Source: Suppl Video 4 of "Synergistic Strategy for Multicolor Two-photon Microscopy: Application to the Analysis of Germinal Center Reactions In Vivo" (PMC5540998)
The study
The authors combine two synchronised lasers (850 and 1230 nm), many fluorophores and a spectral unmixing algorithm to film several cell types at once in popliteal lymph nodes of living, anaesthetised mice.

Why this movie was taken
To track transferred CD4+ T cells around germinal centres, 7-9 days after NP-CGG immunisation (the related figure says day 7). Unmixed 3D view, 500 x 500 x 40 µm. Blue: naive B cells (Hoechst); yellow: germinal centre B1-8 B cells (Kusabira Orange); green: plasma blasts (Blimp1-GFP); red: CD4+ T cells (CMTPX); magenta: follicular dendritic cells (Atto680). White/grey is probably blood vessels (QD655) and cyan autofluorescent macrophages; the available text does not confirm these two colours. Left: no tracks; right: same view with CD4+ T cell tracks, rainbow coloured by time. Scale bar probably 50 µm. Stacks were taken every 20 s by the methods (15 s elsewhere); the printed clock appears to advance about 1 s per frame, so it is probably uncalibrated.

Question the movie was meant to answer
How do CD4+ T cells move within the imaged lymph node volume, and where do their paths run relative to the other labelled compartments?

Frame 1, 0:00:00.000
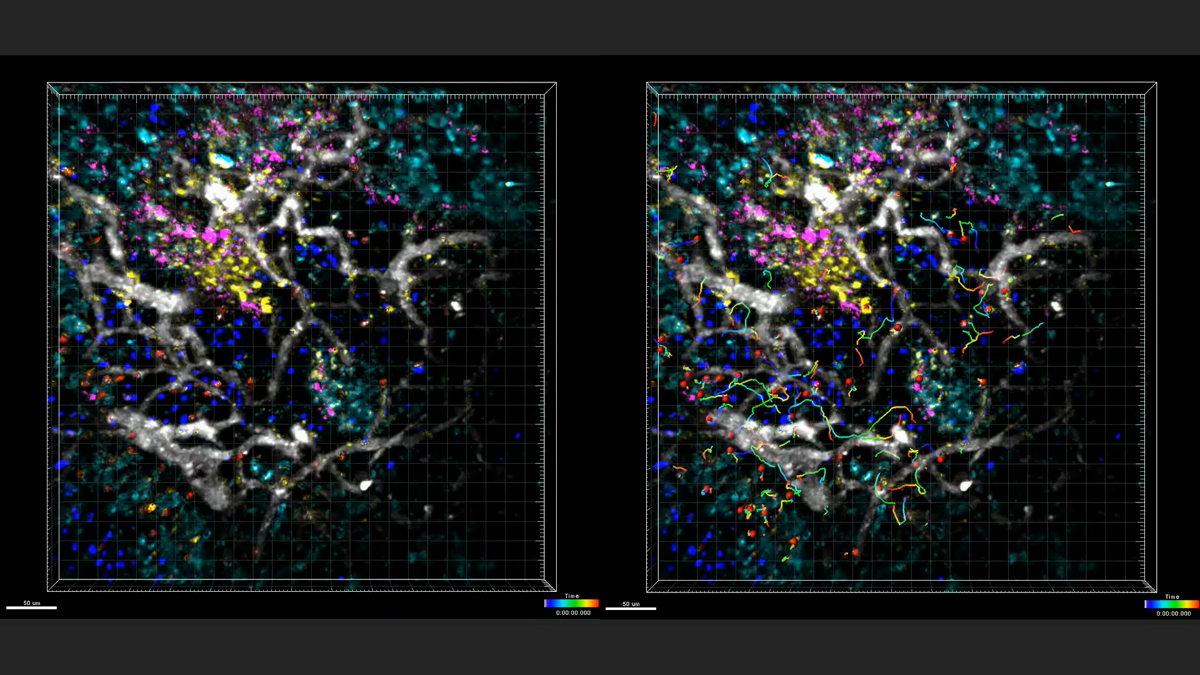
This immunised lymph node is about a week into a germinal centre reaction, with B cells already gathered beside their antigen depot. In germinal centres generally, B1-8 B cells that bind NP divide and mutate in a dark zone, then test their receptors on antigen held by follicular dendritic cells in a light zone. There, follicular helper CD4+ T cells select the better binders, and some progeny become Blimp1+ plasmablasts.

Here Kusabira Orange B cells pack against and partly into the Atto680-marked dendritic cell network, perhaps reflecting that zoning. Hoechst-labelled naive B cells lie mostly outside the cluster, as expected of a surrounding follicle. Probable vessels thread the tissue, and probable macrophages crowd its margins; Blimp1-GFP plasmablasts are not obvious.

The CMTPX-labelled CD4+ T cells are mostly scattered singly beyond the cluster, many near the large vessel on the far side of the naive B cells, possibly the T cell zone or its border. The experiment asks where they crawl. One frame cannot show motion, but the tracks are already drawn in full: some long and winding, others short, and few entering the germinal centre core. Only transferred T cells carry dye, so unlabelled resident helpers could be inside unseen.

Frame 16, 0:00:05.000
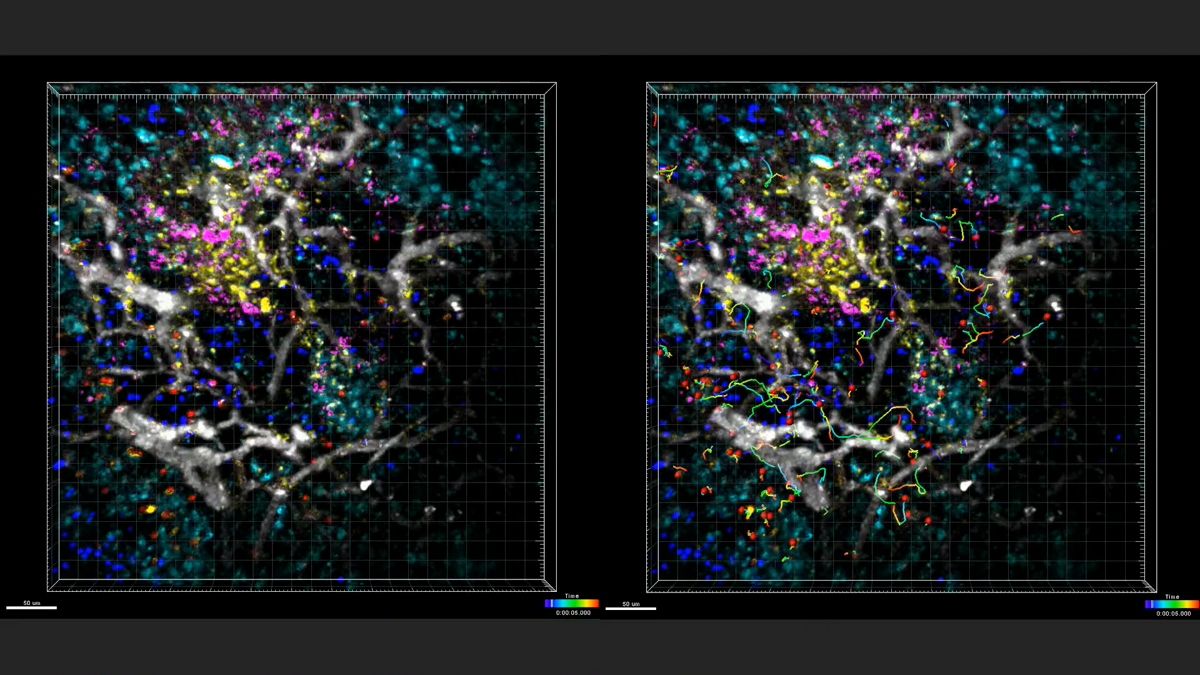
The CD4+ T cells are already crawling through the tissue while the scaffold around them holds still, the contrast expected of searching lymphocytes in a fixed stroma. One CMTPX cell travels about 24 µm beside the vessel on the germinal centre's flank and reaches the cluster's T cell-facing edge, and another covers about 19 µm among the fine vessels near the naive B cells, while many barely move. The Atto680 dendritic cell network and vessel branches shift by a micrometre or less, so tissue drift cannot explain these paths. If each clock step is one 20 s stack, both cells move at roughly 12-14 µm per minute, within the usual range for lymph node T cells, which average more than 10 µm per minute in other work (PMC4865483), by actin-driven amoeboid movement along stromal fibres.

The T cell now at the cluster's edge might be contacting B cells there, but contact cannot be resolved in this projection.

More Kusabira Orange B cells show around the upper vessel as its brightest patch fades. A slight depth shift probably explains both better than B cell migration or a vascular change.

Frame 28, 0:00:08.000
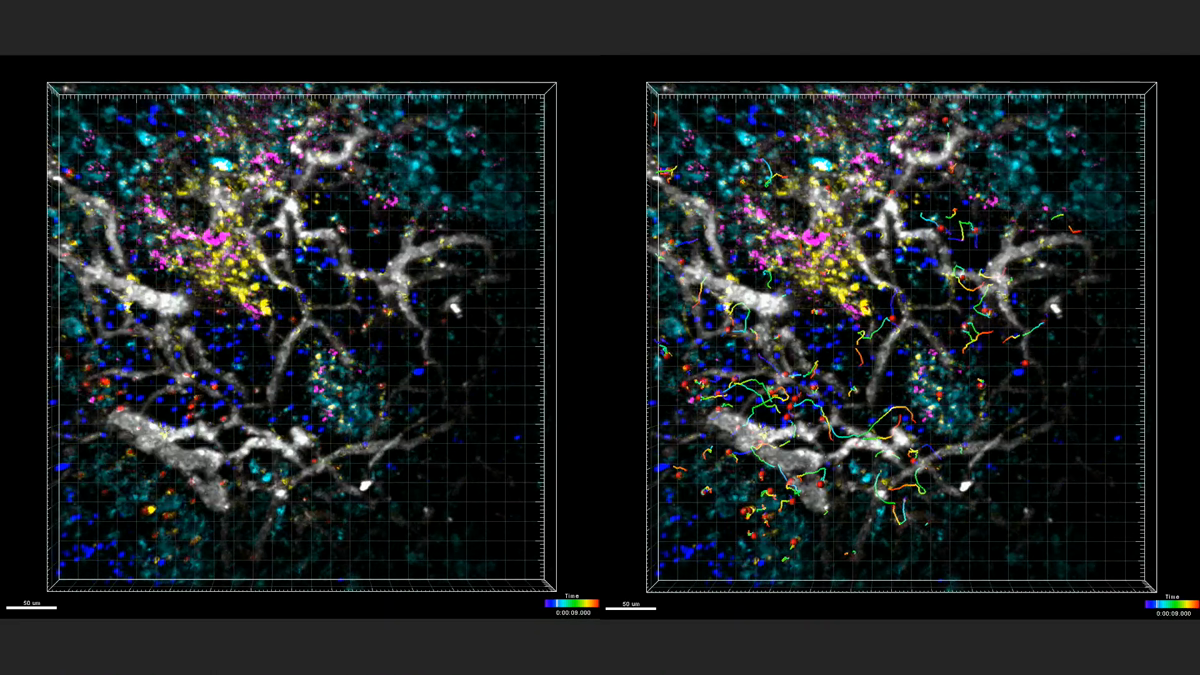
The CD4+ T cells split into crawlers and lingerers, and none can be followed into the germinal centre core. One CMTPX cell descends about 15 µm from among the fine vessels toward the large vessel, and another keeps crawling along a fine vessel at about 12 µm per minute if stacks are 20 s apart. The cell that reached the cluster's T cell-facing edge now pauses there, moving only a few micrometres beside the B cells. A further T cell just outside the Atto680 processes on the cluster's underside scarcely moves at all. Follicular helper cells do pause on antigen-presenting B cells in other work, but here confinement by stroma or vessels could look the same.

The Kusabira Orange core stays about as extensive while Atto680 signal in the cluster falls by roughly a third, especially at the T cell-facing edge; the satellite cluster keeps its share. Follicular dendritic cells are largely sessile and would not withdraw this fast. Vessel branches come into view in step, so a continuing depth shift is likelier than dendritic cell remodelling or Atto680 bleaching alone. The same shift could make T cells appear or vanish without crawling, so only cells followed continuously are good evidence of migration.

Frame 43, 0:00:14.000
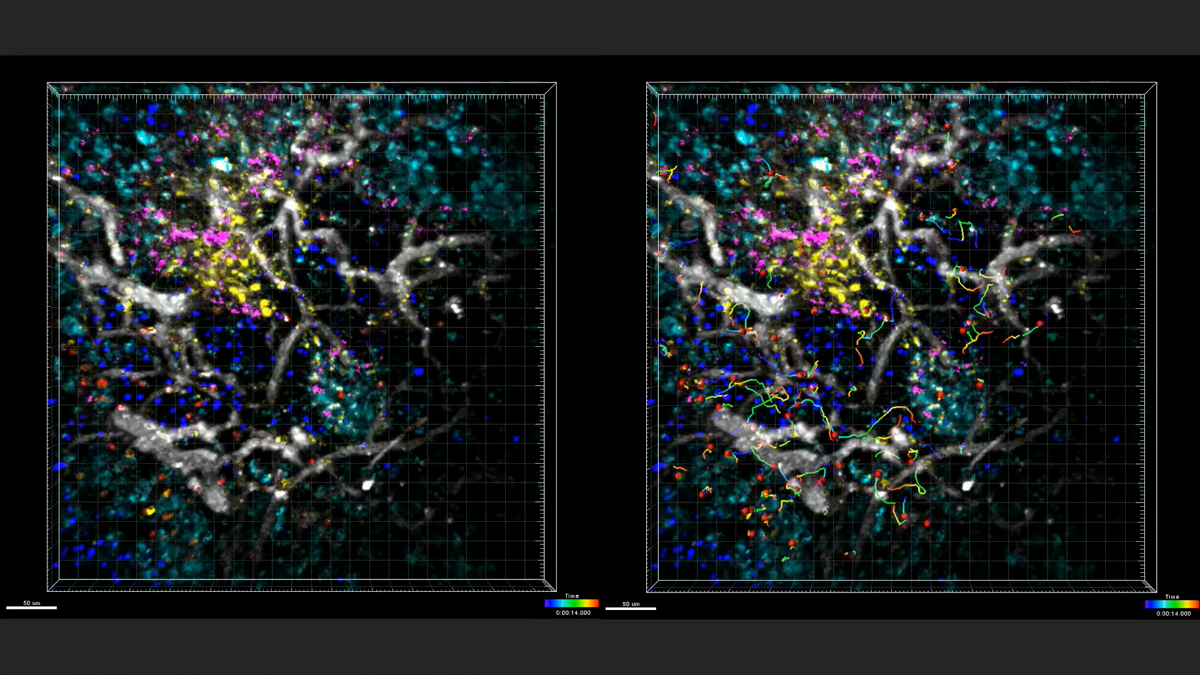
The CD4+ T cells go on searching outside the germinal centre, and one long crawl can now be followed without a break. The CMTPX cell that descended from the fine vessels reaches the large vessel's branch, about 19 µm farther on and about 50 µm from where it began. It runs through vessel-rich tissue, but stromal guidance is only a guess. By contrast, the T cell at the cluster's T cell-facing edge stays within about 5 µm, having lingered there since it arrived. Such pausing would suit B cell contact, yet no entry into the core is visible. Another T cell appears beside the outer fringe of the Atto680 network with no approach path, so it may simply have come into the imaged depth.

The Kusabira Orange B cells hold their core while the Atto680 signal rises and slips back without a sustained recovery, so bleaching cannot yet be judged from it. The vessel beside the upper core brightens modestly over the same time. Changing depth remains likelier than vascular or dendritic cell remodelling.

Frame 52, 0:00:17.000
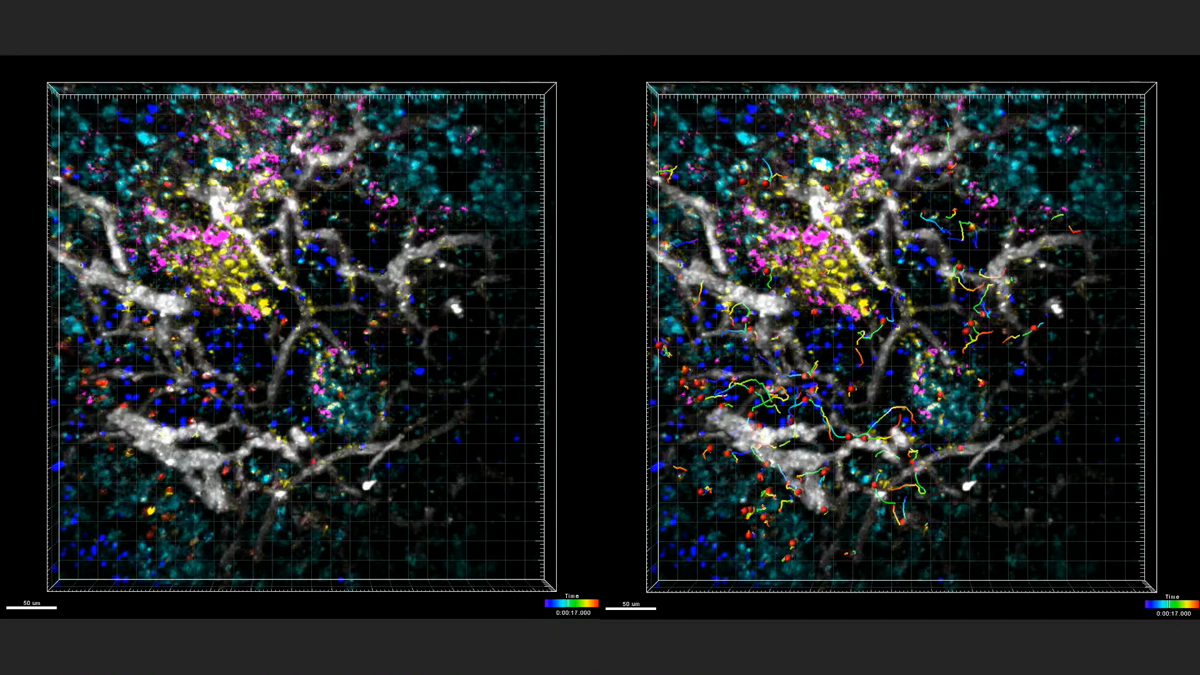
The CD4+ T cells keep searching, still with no clear entry into the germinal centre core. The CMTPX cell at the cluster's T cell-facing edge shifts about 5 µm beside B cells and Atto680-marked processes, just beginning to slide along the margin after a pause of about three minutes at 20 s per stack. That dwell would suit probing of antigen-presenting B cells, but confinement could look the same. The long-path T cell speeds on along the large vessel's branch, covering about 16 µm in three stacks, roughly 16 µm per minute. A second T cell becomes marked a short way ahead of it on the same branch, with no approach path of its own.

The Kusabira Orange core holds its place while more Atto680 patches appear above it and across the upper vessel, taking the total beyond its starting extent. Bleaching alone therefore cannot explain the earlier loss. The large vessel's branch reconnects as a broad vessel beside the core brightens. Such a joint, reversible change strengthens the case for shifting depth over dendritic cell growth or new blood flow, so newly visible T cells need not be arrivals.

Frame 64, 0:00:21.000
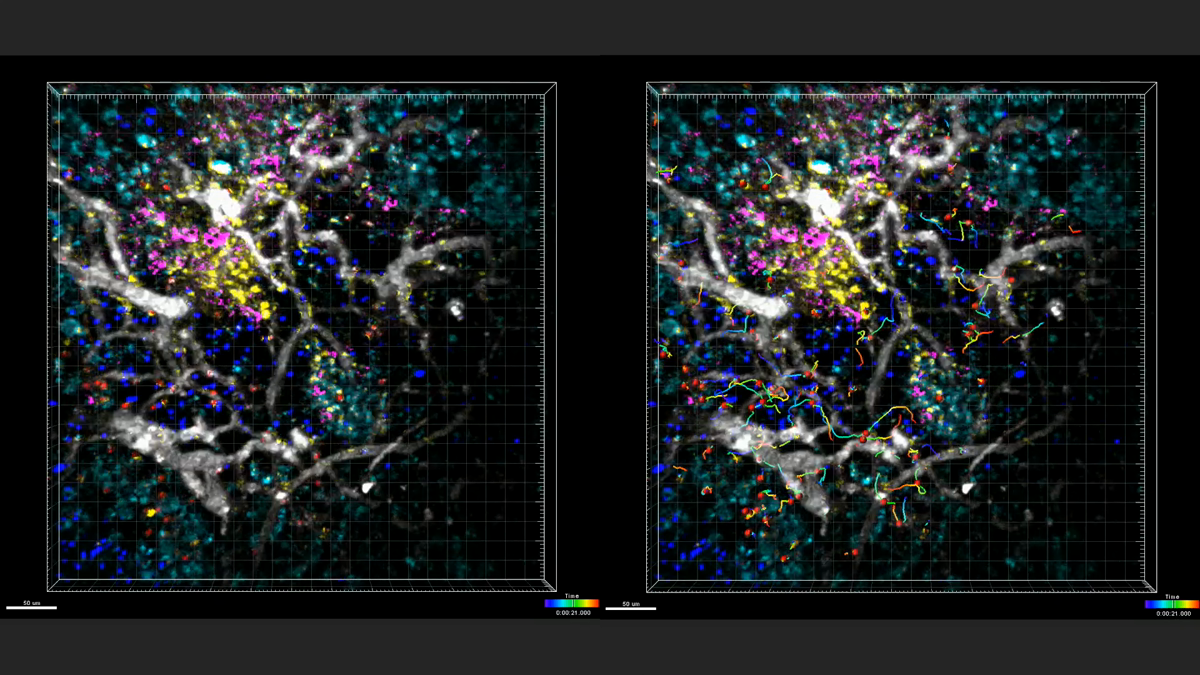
The T cell that paused at the germinal centre's edge leaves, crawling about 20 µm away from the B cells into the naive B cell zone. The CMTPX cell can be followed along this departure for four stacks, roughly 15 µm per minute at 20 s per stack, so it did not simply sink out of the imaged depth. A few minutes' stop followed by release would suit a helper cell that probed B cells and moved on. In other work, contacts shorten once the response becomes follicular (PMC8528402), and helper cells can pass between germinal centres (PMC5165234). Chance confinement could still account for the pause. By the large vessel's branch, the long-path T cell comes within a few micrometres of the second one, at least in projection.

Within the cluster, the brightest Atto680 patch now encloses its clearest dark gaps, about 4-6 µm across, slightly smaller than a lymphocyte. Follicular dendritic cell processes may wrap unlabelled cells there, or simply form a mesh with fine openings.

The Kusabira Orange core holds its place while the vessels above and beside it brighten and the lower Atto680 rim thins, mostly late in the interval. Another depth shift explains this better than a surge of blood flow.

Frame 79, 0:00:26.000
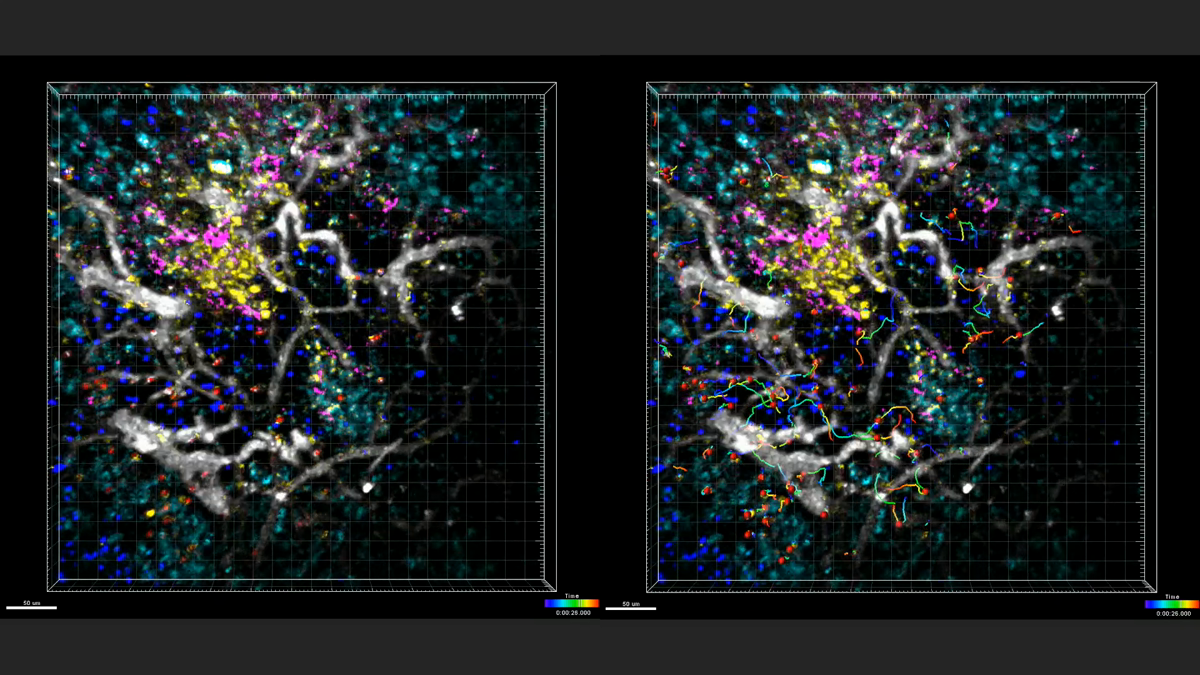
The CD4+ T cells show both parting and pairing around the germinal centre. By the large vessel's branch, the two CMTPX cells that lay almost together diverge: the long-path cell turns off toward the satellite cluster, covering about 18 µm, while the other creeps along the branch. The T cell that left the germinal centre edge crawls a further 10 µm and then stalls among naive B cells, 15-20 µm from the B cell cluster. Beside the satellite cluster, two T cells lie flank to flank and shift about 5-10 µm together, perhaps held by one antigen-presenting cell or strand of stroma.

No tracked path crosses into the core in this view. In the unprocessed version of this recording, however, a CMTPX cell appears inside the projected B cell core at about 0:25, without a sideways approach. It probably rose into the imaged depth, or the tissue moved to expose it.

The bright vessel beside the core fades while a neighbouring hairpin loop and a fine connecting vessel emerge. Such an exchange favours another depth shift over rerouted blood flow. The gaps in the main Atto680 patch narrow as similar gaps appear in the patch above it, as expected of a three-dimensional dendritic cell mesh sampled at changing depth.

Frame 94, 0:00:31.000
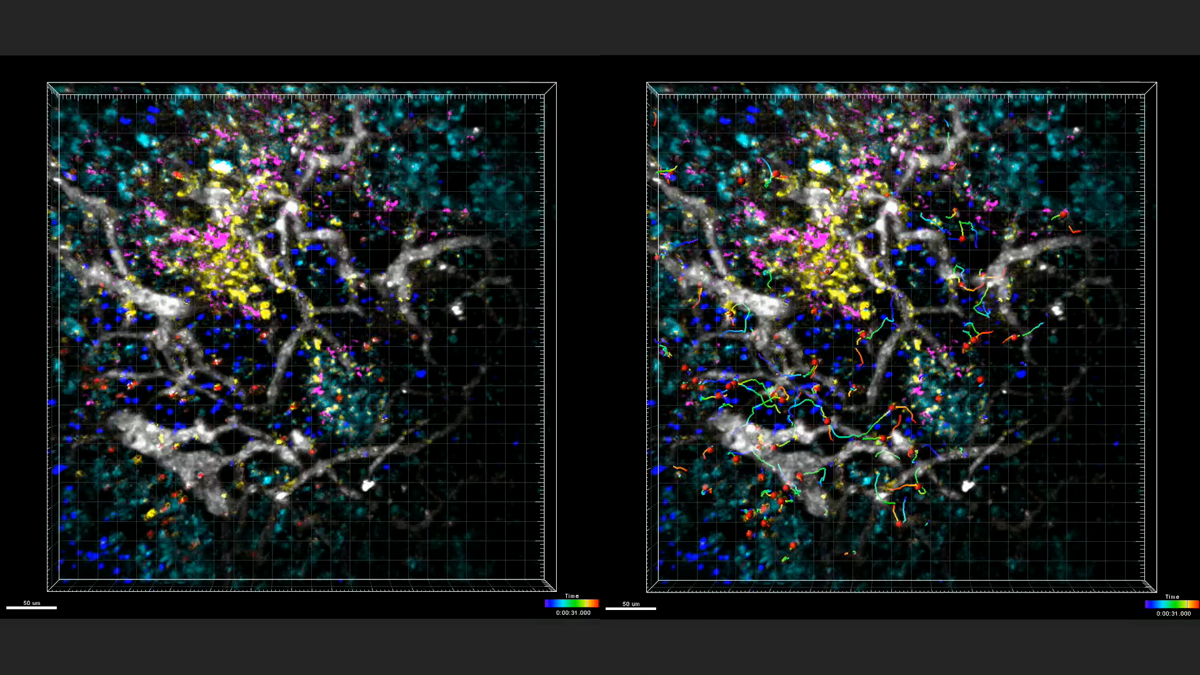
CD4+ T cells are now found within the germinal centre's outline as well as around it. Tracking markers on CMTPX cells appear inside the projected Kusabira Orange core and just beneath the main Atto680 patch, both without a sideways approach and both almost still. They could be helper cells in place among B cells, or cells just above or below the core, since depth is collapsed here.

One CMTPX cell becomes bright at the outer flank of the B cells, on the side away from the large vessel. It can be followed there, after dwelling near the same flank and then creeping several micrometres toward the B cells. Another has sat in the satellite cluster among Atto680 patches and probable macrophages since about 0:05. The two T cells paired beside that cluster stay in view and start to separate, reaching about 10 µm apart, so any shared contact is loosening. The cell stalled among naive B cells scarcely moves.

The vessel along the core brightens briefly then dims, and the hairpin loop fades. Meanwhile the mesh-like Atto680 patch above breaks into scattered spots, while the main patch and B cell core stay put. Follicular dendritic cells would hardly dismantle a network so selectively and quickly, so changing depth still fits best.

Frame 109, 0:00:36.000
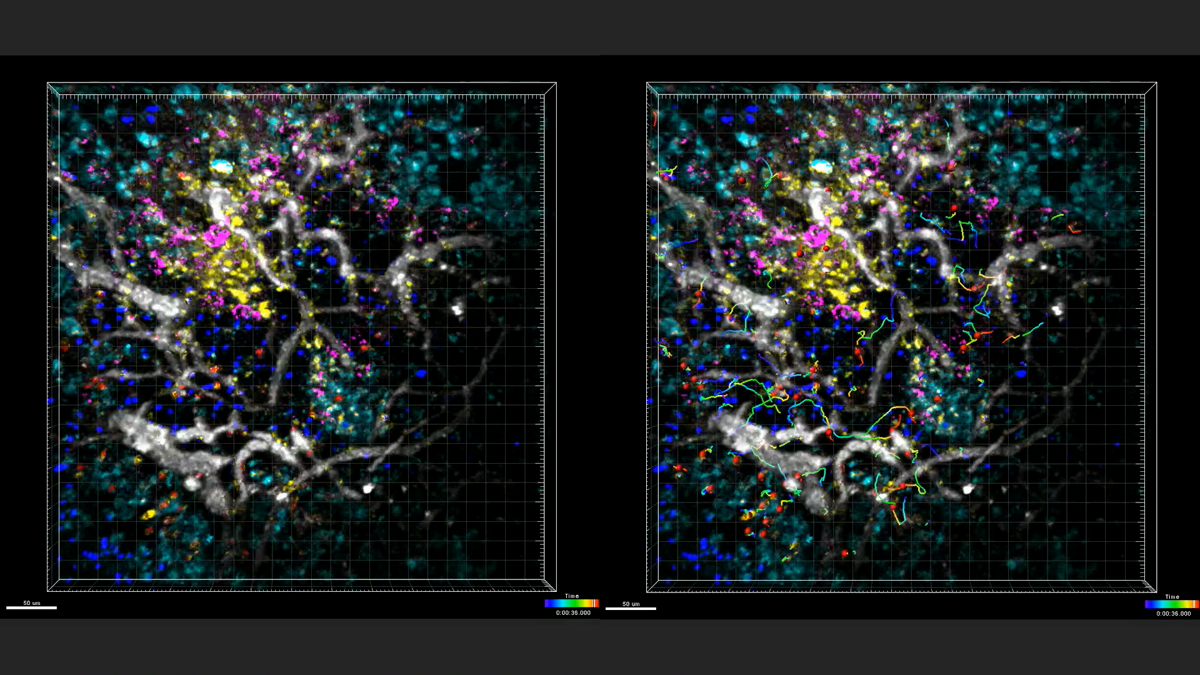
The CD4+ T cells near follicular compartments mostly stay put while others keep travelling. The CMTPX cells at the outer flank of the Kusabira Orange B cells and in the satellite cluster show almost no net displacement, and the one projected inside the core moves only a few micrometres. Prolonged contact with antigen-presenting cells could hold them, but so could confinement or simply low motility, and no partner is resolved. Late in the interval another marker appears just below the main Atto680 patch, without an approach path.

The T cell that had stalled among naive B cells sets off again, crawling about 18 µm farther from the germinal centre, so its halt was temporary. The pair beside the satellite cluster parts to almost 20 µm. By the large vessel's branch, the long-path cell rounds a bend near the satellite cluster, while the slower cell leaves the branch and turns the same way.

The Atto680 rim on the core's T cell-facing side persists while the B cell core holds its place. The hairpin loop brightens again, then fades late as an arching branch shows clearly by the large vessel. Vessels do not sprout and retract this fast, so the imaged depth is probably still shifting, which again exposes deeper or shallower parts of the dendritic cell mesh.

